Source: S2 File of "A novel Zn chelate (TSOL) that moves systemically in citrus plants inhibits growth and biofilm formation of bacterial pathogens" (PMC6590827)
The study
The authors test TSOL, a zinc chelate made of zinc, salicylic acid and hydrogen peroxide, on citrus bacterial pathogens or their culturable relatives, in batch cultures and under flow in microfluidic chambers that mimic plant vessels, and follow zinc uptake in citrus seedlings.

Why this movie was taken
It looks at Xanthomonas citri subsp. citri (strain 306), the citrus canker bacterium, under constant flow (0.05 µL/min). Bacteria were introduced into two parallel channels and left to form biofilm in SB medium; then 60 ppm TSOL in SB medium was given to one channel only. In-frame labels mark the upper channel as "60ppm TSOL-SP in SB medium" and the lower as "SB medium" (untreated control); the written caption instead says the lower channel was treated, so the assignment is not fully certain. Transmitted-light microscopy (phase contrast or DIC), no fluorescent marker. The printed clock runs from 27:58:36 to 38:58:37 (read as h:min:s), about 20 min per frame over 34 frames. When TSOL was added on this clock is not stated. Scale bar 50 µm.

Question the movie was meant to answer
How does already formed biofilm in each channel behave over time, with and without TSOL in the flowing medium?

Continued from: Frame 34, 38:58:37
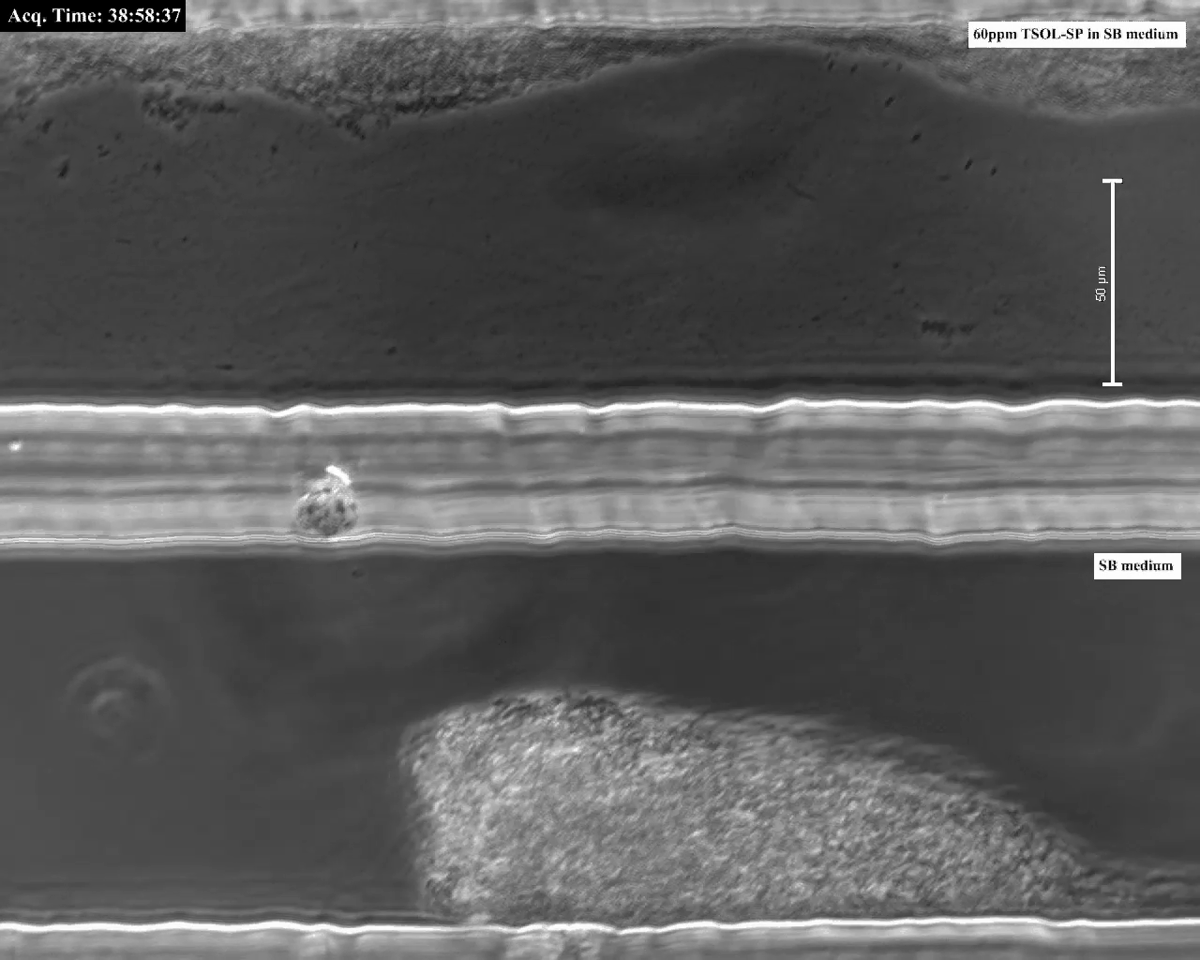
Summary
Xanthomonas citri biofilm size reflects growth and adhesion set against drag and detachment. In the SB-labelled channel, dividing cells and new matrix probably drove the colony's net growth from about 30 µm high at 27:58 to 58 µm at 38:58, by which time it spanned nearly two-thirds of the visible channel width. Growth was interrupted twice. Between 28:58 and 29:18 the tail and outer matrix were lost, more than half of the visible profile. Between 34:18 and 34:38 the colony lost more outer material; haze exaggerated this, but nearly a fifth of the profile was still missing once the medium cleared. Each time an anchored core regrew. Between 37:38 and 37:58 a poorly anchored upstream lobe also gave way, folding back, tearing off or both.

In the TSOL-labelled channel, the wall layer kept its outline to within about 1 µm for 11 hours, without visible expansion or sloughing. One small clump lengthened slightly in the first hour, shifted toward the layer between 33:18 and 33:38, and joined its edge by about 37:38. Specks on the surface were there from the start and only varied in focus. This fits arrested growth with adhesion largely intact.

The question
The movie answers this partly. Established biofilm in the SB-labelled channel kept growing, sloughing and regrowing (compare 27:58, 30:58, 34:18, 36:38 and 38:58). The TSOL-labelled biofilm neither expanded nor dispersed across the same frames, so there is no visible evidence that treatment cleared it.

The study's recording with untreated medium in both channels helps to judge this. There, a similar continuous wall layer thickened by about 10 µm in ten hours, then nearly all of it sloughed within 15 minutes, and mounds in the same device also detached. So an untreated wall layer can grow visibly over this time, and sloughing does not need TSOL. That makes the still layer here more unusual and supports the in-frame labels over the caption, though that layer was younger and thinner.

Whether TSOL caused the arrest is still not shown. There is no pre-treatment record, the addition time is unknown, the starting biofilms differ in form and amount, and each condition has one field. The caption's assignment would make the growing colony the treated one. Nothing here reports viability.

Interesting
First, both sloughing events removed outer matrix but spared a basal core. The core may be more cohesive or better anchored, allowing recolonisation. I am fairly sure of the pattern, less so of the cause. Faster imaging with matrix and viability stains, under stepped flow, in wild type and xanthan mutants, would test it.

Second, haze appeared around 32:38 and 34:38 in the SB-labelled channel, both times also upstream of the colony, and the second episode coincided with sloughing. Biofilm released upstream, or a flow surge, could trigger detachment downstream. Confidence is low, because the first haze caused no visible loss. Tracer beads, pressure logging and upstream imaging could separate these causes.

Third, the TSOL-labelled clump moved in sudden steps, one around 33:18–33:38 and others between 36:38 and 37:58, before settling at the layer's edge. Arrested biofilm may still rearrange, through flexible tethers, drag or pilus motility, which X. citri is known to have (PMC8389850). The movement is clear, the mechanism a guess. Pilus mutants, killed cells and stopped flow would distinguish these, and regrowth after washout would show whether the arrest is reversible.

